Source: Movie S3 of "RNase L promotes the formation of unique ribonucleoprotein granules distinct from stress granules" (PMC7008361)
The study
The authors put synthetic double-stranded RNA, poly(I:C), into cultured human cells to mimic viral infection. This can activate the antiviral enzyme RNase L, which cuts RNA. They study the cytoplasmic RNA-protein granules present in such cells: stress granules, small G3BP1-containing bodies seen when RNase L is active (RNase L-dependent bodies, RLBs), and P-bodies.

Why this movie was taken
It is part of the live imaging of G3BP1 granules and P-bodies. Human U-2 OS cells stably express GFP-G3BP1 (green, marks stress granules and RLBs) and mRFP-DCP1 (red, marks P-bodies), and were transfected with poly(I:C). It is a single two-colour view of a small region. The printed clock runs from 0 to 680 s over 69 frames, about 10 s apart. Time since transfection and scale are not given.

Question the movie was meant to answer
How do green and red granules move and behave over time, relative to granules of the same colour and of the other colour?

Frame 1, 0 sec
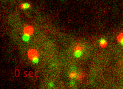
These human U-2 OS cells sort cytoplasmic RNA and protein into condensates without membranes, held together by many weak RNA–protein contacts. DCP1, part of the mRNA decapping machinery, marks P-bodies, which are present even in unstressed cells; G3BP1 binds RNA and marks both stress granules and RLBs. Poly(I:C) mimics viral double-stranded RNA. In other work it activates PKR, which blocks translation initiation and promotes stress granules, and OAS enzymes, whose 2-5A product activates RNase L; widespread mRNA cleavage then yields small, round RLBs instead of large, irregular stress granules. RLBs still form without PKR, ribosome run-off or G3BP1 itself (PMC11234502), so here G3BP1 is a marker rather than the known cause of assembly. The movie will test whether G3BP1 granules and P-bodies meet by chance, stay attached or fuse.

At the start, both condensates have already formed in the strip of cytoplasm that curves under a nucleus, and most bright ones are paired: a compact G3BP1 body sits against one side of a DCP1 body in at least five places. Each partner keeps its own domain, with overlap mainly at the contact, so the two phases touch without mixing, although blur or stacking in depth could exaggerate the overlap. The G3BP1 bodies are round and often smaller than their P-body, which fits RLBs but does not prove RNase L activity. A few fainter G3BP1 granules seem unpaired, while diffuse signal suggests a soluble pool remains. One frame cannot show whether the contacts last.

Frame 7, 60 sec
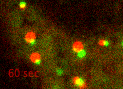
The G3BP1 bodies and P-bodies are behaving as attached partners: contact outlasts repeated reorientation, which argues against chance neighbours. Both left-hand pairs stay joined for the full minute while shifting position, and in the upper one the G3BP1 body moves around the P-body's lower edge, with a second, smaller G3BP1 spot on the P-body's flank at 30 sec. In the small right-hand pair the G3BP1 body swings from above its partner to beside it, and the topmost pair also turns. Thermal tumbling of the pair or sliding along a fluid interface could do this; a round P-body has no landmark to tell them apart. RNA or shared proteins probably bridge the surfaces.

The central P-body carries at least two G3BP1 bodies. One bright body at 0 sec gives way to three fainter spots at 10 sec and only faint signal at 30 sec; by 40 sec a larger body lies beside the P-body and a smaller spot over its face, and both are there again at 60 sec. Bodies moving through the focal plane explain this better than dissolution or mixing. Below, G3BP1 signal lies between two DCP1 bodies at 10–20 sec, then overlaps DCP1 strongly; stacking could explain this, and fusion is not shown. Fainter G3BP1 granules remain apart and mobile.

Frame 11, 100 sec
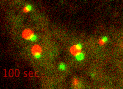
One P-body can hold more than one G3BP1 body. On the central P-body, the smaller of two G3BP1 bodies is a dim spot over the P-body's face at 70–80 sec, becomes bright at its upper edge by 90 sec and is still there at 100 sec, beside the larger one but not merged with it. Because the dim spot can be followed through these frames, it probably turned or rose into focus rather than docking anew.

The other pairs stay together. The two smallest swing through large angles within 10–20 sec, as expected if thermal rotation slows steeply with size. In the lower left pair the contact narrows at 90 sec and overlap returns by 100 sec, so the link may be flexible, although movement between colour exposures could mimic this. The bottom cluster dims in both markers, probably leaving focus together. The isolated G3BP1 granule drifts and flickers in brightness without gaining DCP1, so P-body attachment is not required for its persistence.

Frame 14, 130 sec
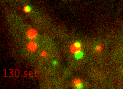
The two large left-hand P-bodies drift together until they almost touch, yet remain separate, round DCP1 bodies. Both lose sight of their G3BP1 partners by 130 sec. The two P-bodies also look slightly smaller, while the topmost and central pairs stay sharp, so a local shift in depth that takes the small partners out of the focal section is probably likelier than two simultaneous detachments or rotations; detachment remains possible until they reappear.

The bottom cluster brightens again in both markers and resolves as a joined pair, supporting the earlier idea that it left focus as a unit. The central P-body keeps both G3BP1 bodies at separate sites, so the second contact is more than a brief crossing. The smallest pairs keep tumbling, and the topmost one briefly reverses its order.

A small DCP1 body enters view at 120 sec without visible G3BP1, suggesting that P-bodies can also exist unpaired. The G3BP1 granule near it at 130 sec may be the earlier isolated one, which blurred out after 100 sec, or a different body.

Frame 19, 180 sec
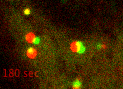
The left-hand P-bodies did keep G3BP1 partners through the apparent loss. By 140 sec the upper one again has its larger G3BP1 body on one side and a small second one opposite, both where they were at 120 sec, as a brief shared shift in depth would give; rotation or re-docking would be unlikely to restore the same arrangement. G3BP1 signal overlaps the lower P-body and shifts to its edge by 180 sec. The small second body on the upper P-body fades nearly to background by 180 sec. The two P-bodies touch or overlap at 140 sec but separate by 150 sec, so proximity alone did not make them fuse.

On the central P-body, the two G3BP1 bodies converge from separate sites and look continuous from about 160 sec. They may be sliding over a fluid interface and starting to coalesce, but their outline is still lopsided, and rotation could simply line them up in projection.

The topmost pair keeps tumbling until its markers coincide, probably stacked in depth rather than mixed. The faint right-hand pair dims and returns with both markers still adjacent.

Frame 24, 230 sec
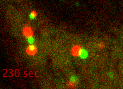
The two G3BP1 bodies on the central P-body probably coalesce. They still form a two-lobed outline at 190–200 sec, which smooths by 210–220 sec and becomes one compact, nearly round body by 230 sec, its length-to-width ratio falling from about 1.7 to 1.2. Surface tension would round a liquid-like condensate this way. The rounded body is about a third larger in projected area than the larger parent, close to what adding the two volumes predicts, so loss of the smaller one from focus is unlikely; one body lying behind the other could still look similar, so it must stay single. The DCP1 body keeps its own round domain, suggesting that like phases can merge while the G3BP1–DCP1 boundary persists.

On the left, the upper P-body's G3BP1 partner moves from its side to its underside, ending between the two P-bodies with only a narrow contact above. It lies close to the lower P-body's G3BP1 body but has not merged with it. That lower body crosses its P-body's face and returns to the top, as expected from rotation or surface sliding.

The topmost pair separates again into adjacent domains, supporting stacking over mixing. The faint right-hand DCP1 body returns without visible G3BP1, so detachment or defocus remains open.

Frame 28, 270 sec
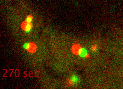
G3BP1 bodies can bridge P-bodies, since each surface can bind more than one partner. The upper left P-body moves up by nearly its own diameter, while the topmost pair hardly shifts, until it meets that pair's G3BP1 body by about 250–260 sec, giving an alternating DCP1–G3BP1–DCP1–G3BP1 chain. By 270 sec the two DCP1 outlines also join, although the stronger overlap could be stacking in depth. This movement separates the two left-hand P-bodies, each keeping its own G3BP1 body, so their near-contact at 230 sec did not hold.

The central G3BP1 body stays single and round throughout, strengthening the case for coalescence. A small DCP1 body appears faintly at its edge by 250 sec and clearly on its far side at 260–270 sec, flanking it with two P-bodies that have not merged. It may have docked from out of focus or rotated into view from beneath.

Faint G3BP1 signal returns beside the right-hand DCP1 body around 240–260 sec, favouring defocus over detachment. The bottom pair stays joined as its G3BP1 brightens, then dims by 270 sec.

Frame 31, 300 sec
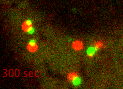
G3BP1–P-body attachment can break. The central G3BP1 body's broad contact with its large P-body narrows by 280 sec, persists at 290 sec, and is replaced by a clear gap at 300 sec. Both stay bright and sharp, so defocus cannot explain this first convincing detachment. The G3BP1 body stays round and the P-body keeps its DCP1, consistent with weak, reversible bridges at the surface. A small DCP1 patch shifts around the G3BP1 body, probably a satellite P-body still attached; a small joined pair sharpens just beyond it at 280 sec and is out of view by 290 sec. By 300 sec a narrow G3BP1 neck links the body to a DCP1 body coming into focus on its right, larger than the small right-hand P-body seen earlier and perhaps a different one, so the G3BP1 body may be changing partners.

In the upper left chain, the small P-body probably coalesces with the large one, leaving two G3BP1 bodies on one DCP1 domain. The joined DCP1 outline is a smooth, elongated body at 280 sec and nearly round by 300 sec, and its DCP1 signal stays close to the two parents' sum. Liquid-like fusion would give this, though a body hidden in depth is not excluded. The lower left G3BP1 body moves to its P-body's top without detaching, and the bottom pair sharpens and turns as a unit.

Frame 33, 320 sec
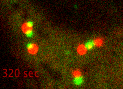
Detachment of the central G3BP1 body proves reversible. The gap from its large P-body persists at 310 sec, supporting a real break, but by 320 sec they touch again. The G3BP1 body stays linked to the right-hand P-body, so it now bridges two P-bodies rather than simply changing partners. Weak surface contacts that break and re-form as the bodies diffuse could explain this, though the brief separation also allows an unseen tether.

A narrow G3BP1 neck joins it to the right-hand DCP1 body, perhaps that pair's own small G3BP1 body, now touching or beginning to merge. The satellite DCP1 patch moves from the G3BP1 body's edge onto its face, consistent with an attached P-body rotating or sliding. The G3BP1 body dims, probably through a shift in depth.

On the upper left P-body, the two G3BP1 bodies draw closer at 310 sec, then spread apart without merging. The lower left and bottom pairs turn but remain attached.

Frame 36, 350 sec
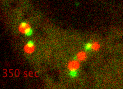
The central P-body loses its re-formed contact within 10 s, so this G3BP1–P-body attachment is short-lived as well as reversible. A gap opens by 330 sec and widens by 340 sec with no visible tether, weakening that earlier suggestion. The G3BP1 body stays attached to the right-hand P-body, and its DCP1 patch travels with it, so one contact fails while others hold.

By 350 sec the freed P-body lies almost against the bottom P-body, yet both keep separate round outlines. A faint G3BP1 granule sits beside the junction, but one frame cannot show binding.

Between 330 and 340 sec the bottom DCP1 body appears larger and the central one smaller. Opposite shifts in depth are the simplest explanation, since the shortest paths preserve identity; a rapid exchange of the bottom G3BP1 body between P-bodies remains possible.

On the left, the upper P-body keeps both G3BP1 bodies at distinct sites, and the lower pair rotates without detaching.

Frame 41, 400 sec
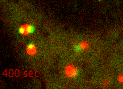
P-bodies probably coalesce with one another. The freed central P-body and the bottom one, almost touching at 350 sec, become a single two-lobed DCP1 body by 360 sec, a smooth oval by 370 sec and a nearly round body by 400 sec, as the length-to-width ratio falls steadily from about 1.6 to 1.1. Surface tension pulling two liquid-like droplets together would give this sequence within about 40 sec. The final body is only a little wider than the larger parent, but two equal droplets gain just a quarter in diameter on fusing; it also holds most of the DCP1 signal of both. Stacking in depth remains possible until it stays single.

The bottom G3BP1 body remains attached at the edge through this merger, shifting around the P-body and partly overlapping it as it dims. The DCP1–G3BP1 boundary therefore appears to survive while like phases join. The faint granule near the junction moves away by 360 sec, arguing against stable binding.

The upper left P-body turns with its two G3BP1 bodies, which end on opposite sides, still unmerged. The right-hand pair stays joined, but its G3BP1 body dims and blurs, probably leaving focus, and its DCP1 patch is no longer distinct.

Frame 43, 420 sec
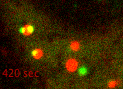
The merged bottom P-body stays single through 420 sec, with one smooth, slightly oval outline that now looks fuller than before, which strengthens the case for P-body coalescence over stacking. Its G3BP1 body, only a faint smear at the edge until 410 sec, is bright and round on that same side at 420 sec, probably having returned to focus. Overlap has gone and the two barely touch, if at all, so their contact may be loosening.

The right-hand pair sharpens at 410 sec with a clear G3BP1–DCP1 interface, confirming the earlier defocus, but by 420 sec its P-body shows almost no G3BP1. Movement in depth or detachment could explain this. Transfer of that body to the bottom P-body is unlikely: both G3BP1 bodies are visible at 410 sec, and the move would cover more than two P-body widths in 10 s.

The lower left G3BP1 body swings from its P-body's top to its side without detaching. The upper P-body keeps two G3BP1 bodies on opposite sides, still unmerged.

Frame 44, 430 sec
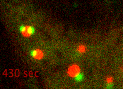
The merged P-body and its G3BP1 body tighten their contact again, so the loosening suggested at 420 sec was brief or only apparent. The G3BP1 body shifts from the P-body's side toward its underside, and a narrow band of overlap now marks the interface, while both move deeper into the lower part of the field together. Weak surface bridges that stretch or break and quickly re-form could explain this, as could a small tilt in depth. The P-body remains single and rounder, further supporting coalescence.

The right-hand P-body moves away from it and looks smaller, probably through a shift in depth. It still has no distinct G3BP1 body, only faint haze below it, so detachment and defocus remain unresolved.

Near the lower right edge, a small DCP1 body now has dim G3BP1 signal beneath it, either newly docked or rotated into view. The left-hand P-bodies keep their partners, whose G3BP1 signal extends slightly farther outward, consistent with small rotations.

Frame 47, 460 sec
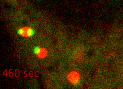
The right-hand P-body still has a G3BP1 partner, so the loss suspected at 420 sec was probably movement in depth, not detachment. A bright G3BP1 body appears directly beneath it at 440 sec, where there was only haze at 430 sec, with a small DCP1 patch on its far edge like the earlier satellite. Both markers then blur together by 450 sec and nearly vanish by 460 sec, as expected if the pair leaves focus as a unit.

The bottom P-body's G3BP1 body fades abruptly at 440 sec, but weak G3BP1 signal remains at its lower right edge while the right-hand body is bright, and stays there through 460 sec. Two separate bodies shifting in depth explain this better than a hop from one P-body to the other. The merged P-body stays single and round, further supporting coalescence.

On the left, the upper P-body's two G3BP1 bodies stay on opposite sides, one briefly overlapping its face at 440 sec. The lower G3BP1 body swings upward without detaching. The small lower-right P-body drifts out of view, leaving its possible docking untested.

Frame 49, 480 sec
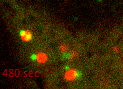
The bottom P-body and the right-hand P-body each have their own G3BP1 body, since both are visible together at 480 sec; this makes the suspected transfer at 440 sec unlikely. The bottom P-body's G3BP1 signal, a weak trace at its lower edge at 470 sec, brightens and lies at its right side by 480 sec, as expected if the pair rotates it back toward focus. A small, initially unpaired G3BP1 granule also comes up against the opposite side of this P-body by 480 sec. It may be docking, but only persistence would distinguish that from a passing encounter.

The right-hand G3BP1 body returns brightly at 470 sec, then dims between two faint DCP1 patches. One may be its earlier satellite, supporting the idea that it bridges P-bodies.

On the left, the upper P-body turns, bringing one G3BP1 body over its face while keeping both distinct. The lower pair's overlap shrinks to a bare touch, from rotation into side view or a loosening bridge.

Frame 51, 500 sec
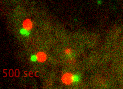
The lower left pair breaks and re-forms its contact within 20 s. A clear gap separates its G3BP1 body from the P-body at 490 sec, with both sharp, and they touch again at 500 sec. This supports a genuinely loosening bridge at 480 sec over rotation alone, although the partners' quick return leaves room for a thin, unseen tether.

The upper left P-body shifts by about its own diameter between 490 and 500 sec, while its two G3BP1 bodies barely move and end up side by side beneath it. Their strong overlap with DCP1 vanishes, so they had been stacked over or under the P-body rather than mixed into it. The whole group probably tipped, or the P-body slid along its partners. The two G3BP1 bodies now adjoin in a two-lobed shape, which may be early coalescence or mere alignment.

The small granule beside the bottom P-body is gone by 490 sec, favouring a passing encounter, while its established partner stays and brightens. The right-hand pair sharpens, then blurs together again.

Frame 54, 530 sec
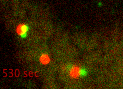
The lower left G3BP1 body probably rolls around its P-body and out of focus while still attached. It swings from the P-body's side to its upper left with clear overlap at 510 sec, becomes a dim haze at the top by 520 sec, and is gone by 530 sec. This continuous path, with DCP1 staying sharp, favours rotation or surface sliding over abrupt release, but only its return could exclude detachment.

The upper left P-body's two G3BP1 bodies sweep from beneath it, across its face, to its right side as a group. They remain two-lobed at 530 sec, so touching has not yet led to complete coalescence; fusion may be slow, or they may only be neighbours in projection.

The right-hand pair brightens at 510 sec with its markers stacked, then blurs as adjacent domains. By 530 sec, faint G3BP1 haze, probably from this pair, lies against the bottom P-body, perhaps at another depth. The bottom P-body keeps its own G3BP1 partner as both move upward.

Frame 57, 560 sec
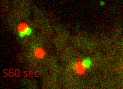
The lower left P-body still has its G3BP1 partner: a bright G3BP1 body is touching its top at 540 sec, where haze was last seen at 520 sec. This supports attachment through a turn out of focus, though a brief unseen release remains possible. At 550 sec the partner lies farther out to the upper left, dimmer and at most barely touching, and by 560 sec only haze remains while DCP1 stays sharp. The contact may be loosening as the body leaves focus; the frames do not show whether it is still attached.

The upper left P-body's two G3BP1 bodies move around to its underside as a group, yet remain separate lobes. Sixty seconds after they first adjoined they have not fused, so the two-lobed shape at 500 sec was probably alignment; each may be held at its own site on the surface.

The bottom pair blurs together at 540 sec, then sharpens as its G3BP1 body swings toward the top, still joined. The faint G3BP1 body on its other side, flanked by faint DCP1 at 550 sec, dims by 560 sec, leaving bridging unproven. The weak G3BP1 spot above the cytoplasmic strip lies over the nucleus, so it says nothing about whether RLBs need P-bodies.

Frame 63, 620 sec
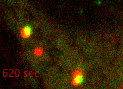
A G3BP1 body leaves the lower left P-body and apparently touches the upper P-body's G3BP1 cluster, so these bodies can leave one host and approach another. At 570 sec it lies between the two P-bodies, clearly apart from the lower one; by 580 sec it is gone and a dim third lobe hangs beneath the upper cluster, brightening at 590 sec. The lower P-body keeps its DCP1, though blurred around 590–600 sec, and shows no G3BP1 through 620 sec, so it persists without a visible partner.

The upper cluster then crosses its P-body's face. At 600 sec it shows only two lobes and its G3BP1 signal drops back to about the two-body level, so the newcomer probably left focus or detached after some 20 sec; hiding in overlap is also possible. At 610–620 sec the cluster is one oval G3BP1 domain, from coalescence or from bodies lined up in depth.

Near the bottom pair, two DCP1 lobes appear at 590 sec, probably as a second, previously defocused P-body arrives, though fission is conceivable. They stay close beside strongly overlapping G3BP1, but remain two-lobed at 620 sec, so fusion is unproven.

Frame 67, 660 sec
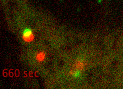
The upper P-body's G3BP1 cluster has possibly coalesced, though not into one body of all three. From 610 sec it is a single outline that stays elongated while shifting between the P-body's top and right side, and it becomes a more compact cap at 660 sec. Its G3BP1 signal is no more than that of the original two bodies, so the newcomer is not accounted for. Two bodies merely stacked should have come apart in some of these views, but slow rounding, one body leaving focus or both staying aligned could give the same shape. The DCP1 body remains round beneath it, so the G3BP1–DCP1 boundary holds.

The bottom cluster's two DCP1 bodies have not fused. By 630–640 sec a G3BP1 body lies between them, and at 640 sec faint G3BP1 also marks the upper one's far side, suggesting an alternating chain bridged by surface contacts. The cluster then fades in both markers, probably leaving focus together, with the G3BP1 body still beside both faint DCP1 patches.

The lower left P-body blurs at 630–640 sec and returns sharply by 660 sec, still without G3BP1, so a P-body can persist without a visible partner.

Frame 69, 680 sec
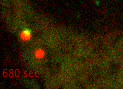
The upper P-body and its G3BP1 cap end the movie still attached as two distinct phases. The cap is single and, at 670 sec, round for the first time, which is consistent with the two-body cluster having merged. It then dims and slips farther over the DCP1 body toward its upper right by 680 sec. It is probably tilting out of focus rather than dissolving or mixing, because DCP1 stays bright and round.

The lower left P-body almost vanishes at 670 sec and returns sharp by 680 sec, too quick a round trip for disassembly and reassembly, so it probably moved in depth. It still shows no G3BP1, about 100 s after its partner left. The bottom cluster fades to haze and then disappears in both markers, leaving its bridging and possible fusion unresolved.

Across the movie, unlike condensates release, re-dock and perhaps change partners without visibly mixing, while like condensates sometimes appear to coalesce. Weak, reversible surface bridges between immiscible phases would explain both.

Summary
Poly(I:C)-treated U-2 OS cells hold two kinds of RNA–protein condensate beside the nucleus: G3BP1 bodies, round and compact like RLBs though RNase L activity was not tested, and DCP1-marked P-bodies. Both exist at 0 sec, mostly in pairs, and most pairs stay joined for minutes while tumbling or shifting around each other. Contacts can also break. The central pair separates at 300 sec, touches again at 320 sec and parts by 330 sec. The lower left pair opens at 490 sec and rejoins at 500 sec, then its G3BP1 body leaves and briefly touches the upper P-body's cluster at 580–590 sec. Like bodies probably coalesce: two G3BP1 bodies become one by 230 sec, a small and a large P-body by 300 sec, and two P-bodies by 400 sec. In each case the outline rounds, and in the P-body mergers most or all of the two parents' signal remains. The later G3BP1 cluster on the upper P-body is less certain. Unlike bodies never visibly blend. Weak surface bridges, perhaps RNA or shared proteins, between immiscible phases would explain this, but the bridges were not seen. Many disappearances were probably movement out of focus.

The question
The movie answers partly. G3BP1 bodies and P-bodies move together, sometimes release and re-dock, and keep separate domains; overlap repeatedly resolves into adjacent bodies. The 0–60, 230, 300–330 and 490–500 sec frames show this best, and 570–590 sec suggests a possible change of host. Like bodies can probably fuse: G3BP1 bodies at 160–230 sec, P-bodies at 260–300 and 350–420 sec. Contact does not guarantee it, since the left-hand P-bodies touch at 140 sec and part by 150 sec. A single focal plane and 10 s intervals leave stacking in depth as an alternative for each fusion, and one small region cannot give frequencies.

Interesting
First, one P-body can carry two G3BP1 bodies, as the central one does from 40 sec and the upper left one at 400 sec on opposite sides, and one G3BP1 body can touch two P-bodies (260–280, 320 sec). Surfaces may offer several docking sites, so chains could form. I am fairly sure of multiple contacts, less so of stable bridging. Fast volumetric imaging, with depletion of candidate linker proteins, would test it.

Second, G3BP1 bodies seem to round up more slowly than P-bodies. The central pair takes about 70 s from joining to near-round, and two on the upper P-body adjoin from 500 sec but stay lobed at 600 sec, whereas the larger P-body merger takes about 40 s and the smaller about 30 s. Their material may be more viscous or have lower surface tension, or surface anchoring may hold them apart. Confidence is low, because projection can mimic contact. FRAP and three-dimensional fusion timing would help.

Third, a P-body keeps its DCP1 for about 100 s after its G3BP1 partner leaves, and an isolated cytoplasmic G3BP1 granule can be followed for about 40 s (60–100 sec) without DCP1. Neither seems to need continuous contact, with moderate confidence for P-bodies and less for G3BP1 granules, given possible hidden partners. Long volumetric tracking, and imaging after depleting each condensate's scaffold, would test it.

